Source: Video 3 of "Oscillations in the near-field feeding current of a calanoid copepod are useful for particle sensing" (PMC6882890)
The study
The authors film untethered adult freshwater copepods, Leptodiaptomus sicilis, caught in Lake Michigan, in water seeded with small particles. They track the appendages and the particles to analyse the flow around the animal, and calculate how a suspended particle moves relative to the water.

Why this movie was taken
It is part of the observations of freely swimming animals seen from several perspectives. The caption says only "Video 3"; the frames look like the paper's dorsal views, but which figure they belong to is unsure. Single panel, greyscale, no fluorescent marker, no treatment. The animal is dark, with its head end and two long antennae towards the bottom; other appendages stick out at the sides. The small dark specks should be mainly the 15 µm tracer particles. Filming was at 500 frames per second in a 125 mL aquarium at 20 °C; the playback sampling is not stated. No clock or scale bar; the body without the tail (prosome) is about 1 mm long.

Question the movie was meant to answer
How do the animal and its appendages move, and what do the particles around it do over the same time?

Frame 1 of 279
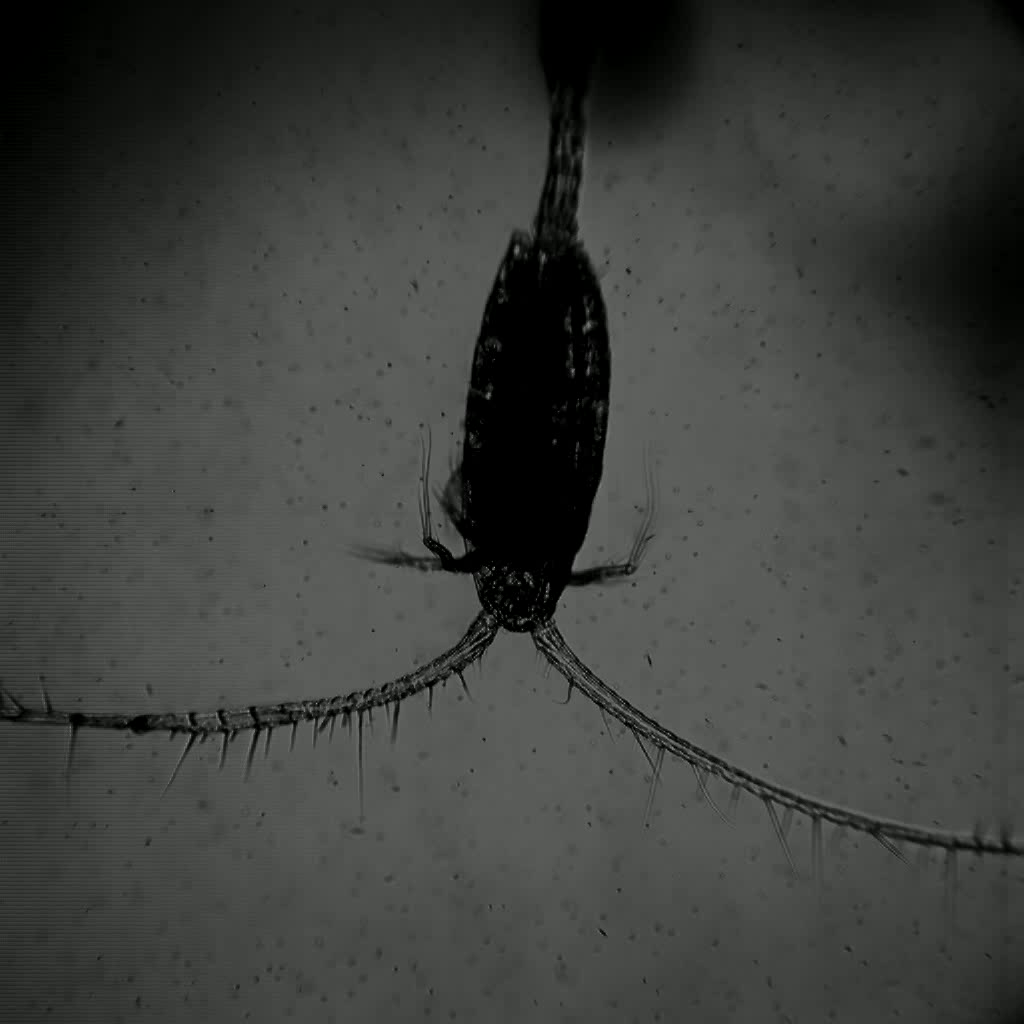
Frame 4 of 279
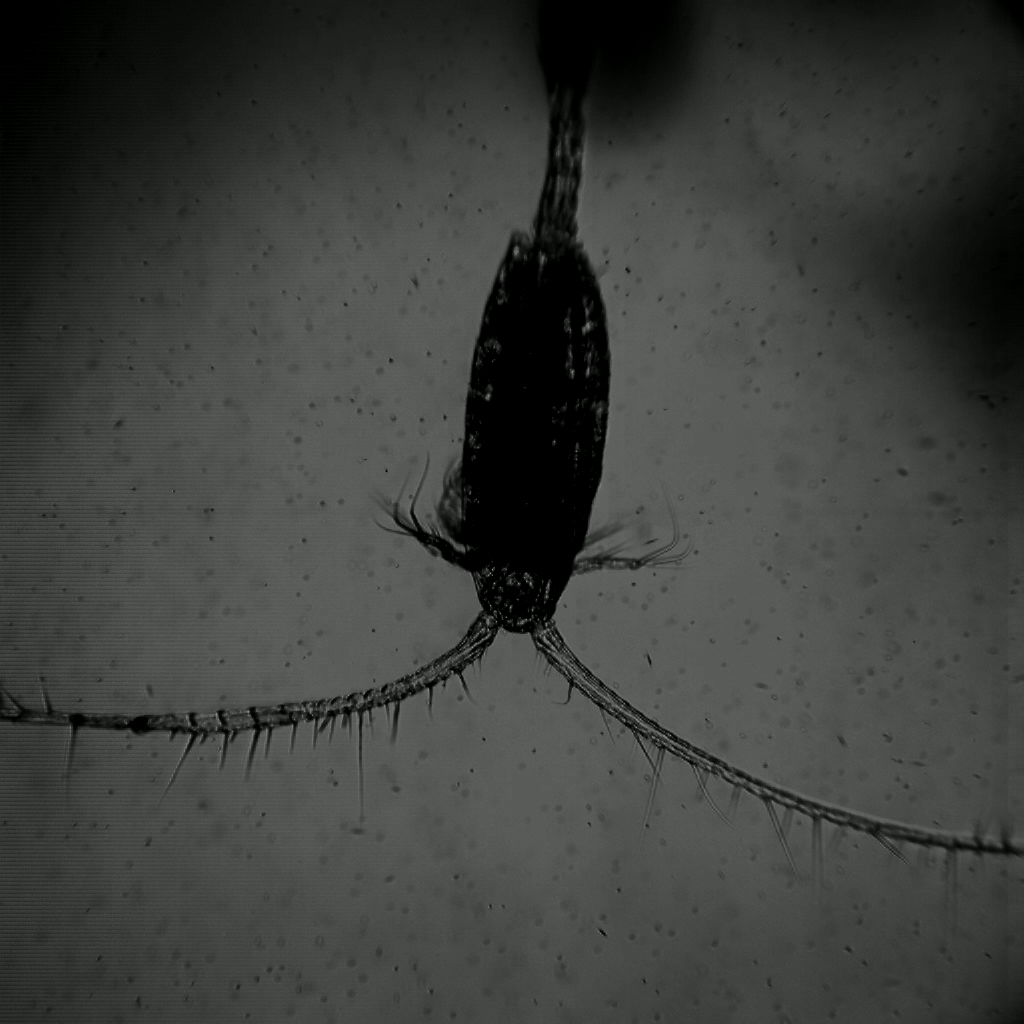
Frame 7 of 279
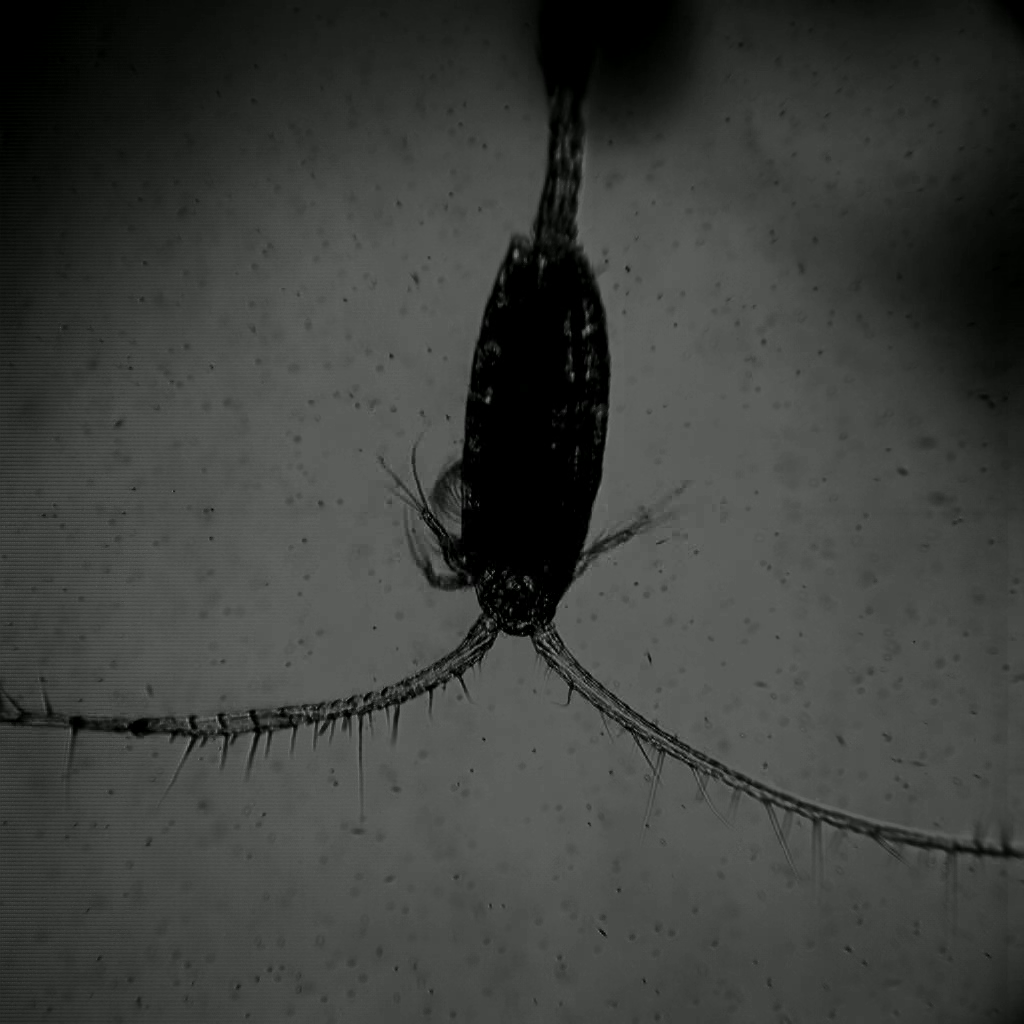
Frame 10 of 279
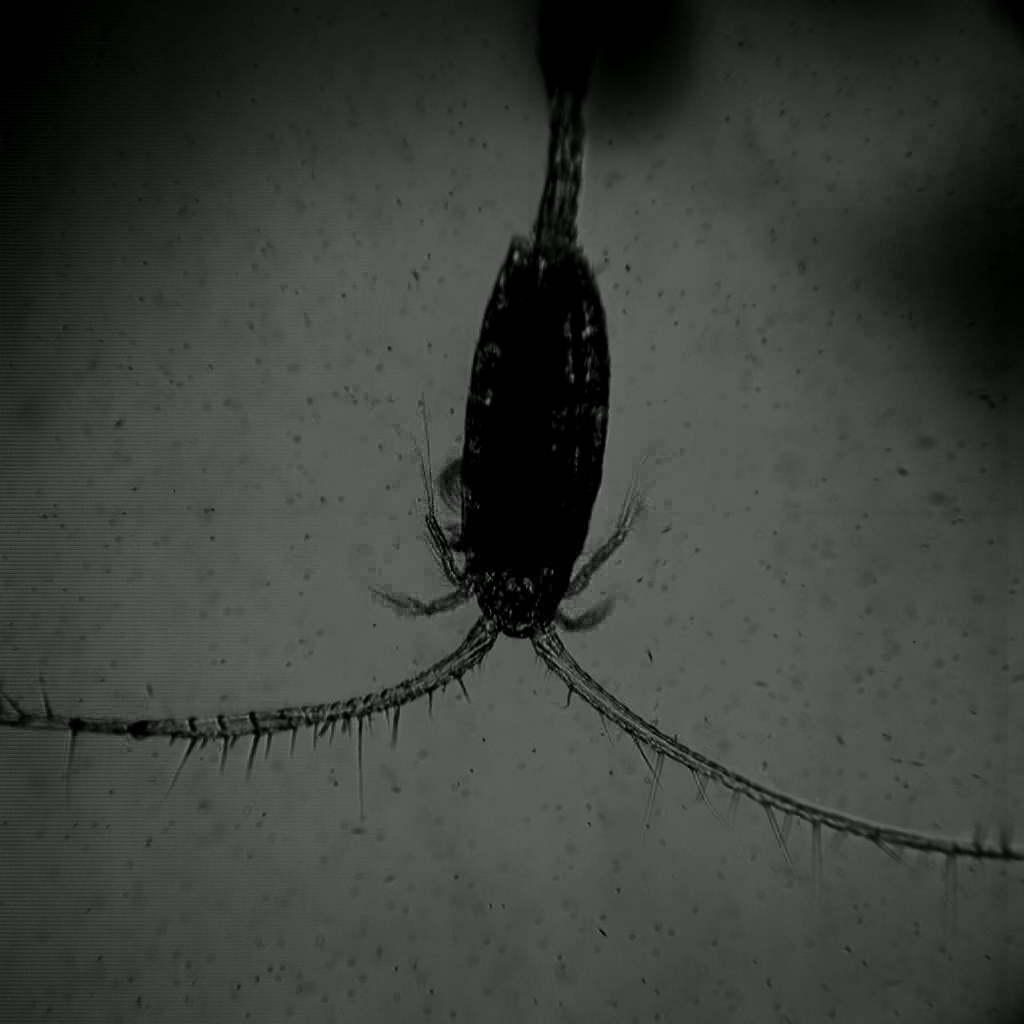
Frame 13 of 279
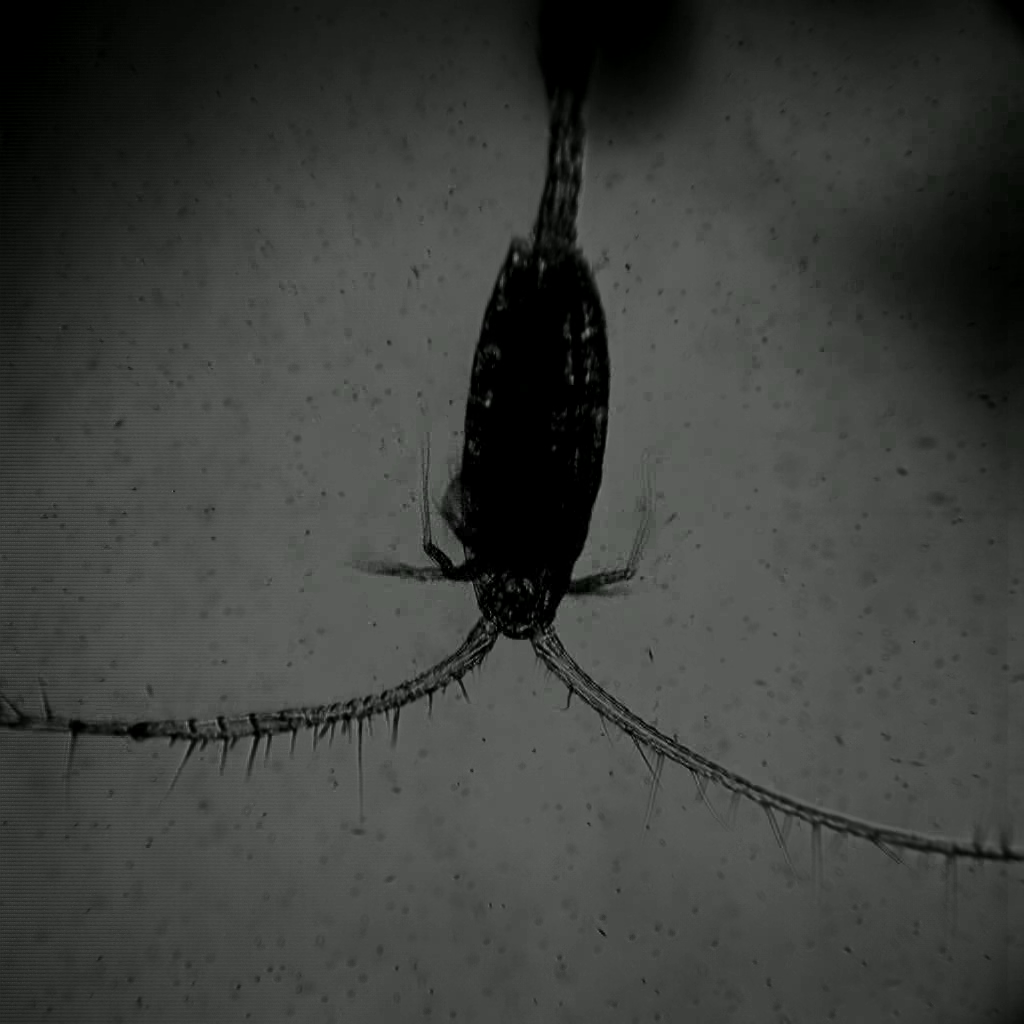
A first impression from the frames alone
The body lurches forward once per beat although two branch pairs sweep tailward in each beat. Seen: the head edge in the kymograph advances along a straight average line with small regular ripples. The notes measure speed swinging from about 0.35 to 1.35 mm/s (if no frames were skipped), peaking midway through the longer branch's tailward sweep. Both branch types sweep tailward in opposite phases, so two equal thrusts would give two surges per beat. A single surge implies unequal contributions. Inference: the longer branch supplies most of the thrust, while its partner mainly keeps water moving past the mouthparts or works in a direction outside the image plane. That would be a division of labour between propulsion and feeding current.

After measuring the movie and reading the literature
Copepod lurches forward once per feeding-limb beat
In one filmed copepod the body makes one dominant forward surge in every beat of its feeding limbs (22 of 22 beats), but the movie cannot tell which limb branch does the pushing.

The decisive tests of this idea cannot be run here: there is no synchronised side view of this animal, no way to silence a limb pair, and I did not measure the feeding current. What follows separates what is seen from what is guessed.

Seen. An untethered adult copepod glides forward while its feeding limbs beat about 41 times a second, if no frames were skipped. I tracked its body in all 279 frames and counted 22 complete beats. In 22 of 22 there is one dominant forward surge, it peaks while the longer limb branch sweeps tailward, and no second surge reaches 0.8 of its size. Speed changes about five-fold within a beat. Background patches barely move and synthetic motion is recovered faithfully. So the reader's main observation holds.

Two details need correction. First, the speed wave is not smooth: twice the beat frequency carries two thirds the amplitude of the beat itself, because the surge is followed by a shoulder and a sharp slow-down. Whether the shoulder is a real second rise is unclear: it rises in 22 of 22 beats on the middle prosome but 6 of 22 at the head and 1 of 22 on the right antenna, so pitching may contribute. Second, the branches are not opposite. They lag by about 124 degrees at the outer radius and 85-144 across radii, and sweep tailward together for part of the beat.

Untested: the cause. The body is slowest when only the partner sweeps tailward, 22 of 22 beats, which suits the reader's view. A crude force model also prefers unequal branches at short lags. But if the body lags the force by 2-4 ms, the surge belongs to the overlap of both sweeps, and at longer lags the model gives the long branch no power at all. I cannot tell which branch pushes, and the pumping role of the partner was not measured.

Repeats. A lateral film, Video 1, shows beat-locked forward speed with a strong second harmonic in 7 of 10 windows. There the two harmonics are about equal at the head, which does not support a single dominant surge in general. Video 2 is not testable.

Known work. All four figures and the supplement of the source paper were viewed; it does not report body speed within a beat. The nearest opened paper describes Temora nauplii propelled by the second antenna while other limbs beat in counter-phase. What remains is one adult of a freshwater species: a modest new case of a known kind.

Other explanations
1. Reader's division of labour. For: 22/22 surge timing; partner-only sector slowest in 22/22. Against: depends on assumed lag; feeding current not measured. About 0.3.
2. Surge from overlap of the two sweeps, both pushing. For: fits a 2-4 ms lag. Against: equal gains fit worse than free gains at every lag tried. About 0.3.
3. Hidden limbs (maxillipeds and others seen ventrally in Video 1) contribute. Not testable in this dorsal view. About 0.2.
4. Pitch seen in projection. For: Video 1 rear and head move oppositely once per beat; head-urosome length oscillates 0.17 px; the second rise differs from 22/22 to 1/22 between patches. Against: all patches share the main surge and the 2f line. Unlikely for the main surge, about 0.1; a serious rival for the second rise.
5. Tracking or compression artefact. Against: synthetic and background controls. About 0.02.
These overlap and need not sum to one.

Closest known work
Nearest: PMC3480368 (opened). Nauplii of Temora longicornis in slow feeding-current swimming: body velocity oscillates with each beat, propulsion is gained from the second antenna's power stroke, antennules and mandibles beat in counter-phase; linked to hovering while feeding. Same: beat-locked speed, one limb proposed as propulsive, partners out of phase. Differs: nauplius, marine, velocity turns negative.
PMC7671147 (opened): barnacle nauplii; antennae are the main propulsive limb and anti-phase limbs anchor the body and help guide feeding flow.
PMC11567967 (opened): adult Euchaeta cruising; stroke frequency and flow, no within-beat limb attribution in passages read.
PMC10336373 (opened): adult Centropages; beat frequency and mean speeds, thrust as one appendage force.
Left as new: only the beat-resolved speed and branch phase of one adult Leptodiaptomus. Older closed-access work on adult copepod limbs could not be checked and may already cover it.

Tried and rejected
My first draft called the shoulder a second push: withdrawn as a firm claim, because head (6/22) and right antenna (1/22) do not show a rise. Opposite phases: replaced by 124 degrees at the outer radius, 85-144 across radii. A purely 1f speed swing: rejected by the 2f line. Keyframe ripples and camera shake: rejected. Partner-only force model: R2 at most 0.34. Two tracking scripts failed because a patch left the frame and were replaced by a check. Video 1 kept every third frame; amplitudes in a check were also given corrected for interval averaging, and 3 of 10 windows fit poorly, with one cause being a last-frames discontinuity seen in a check.

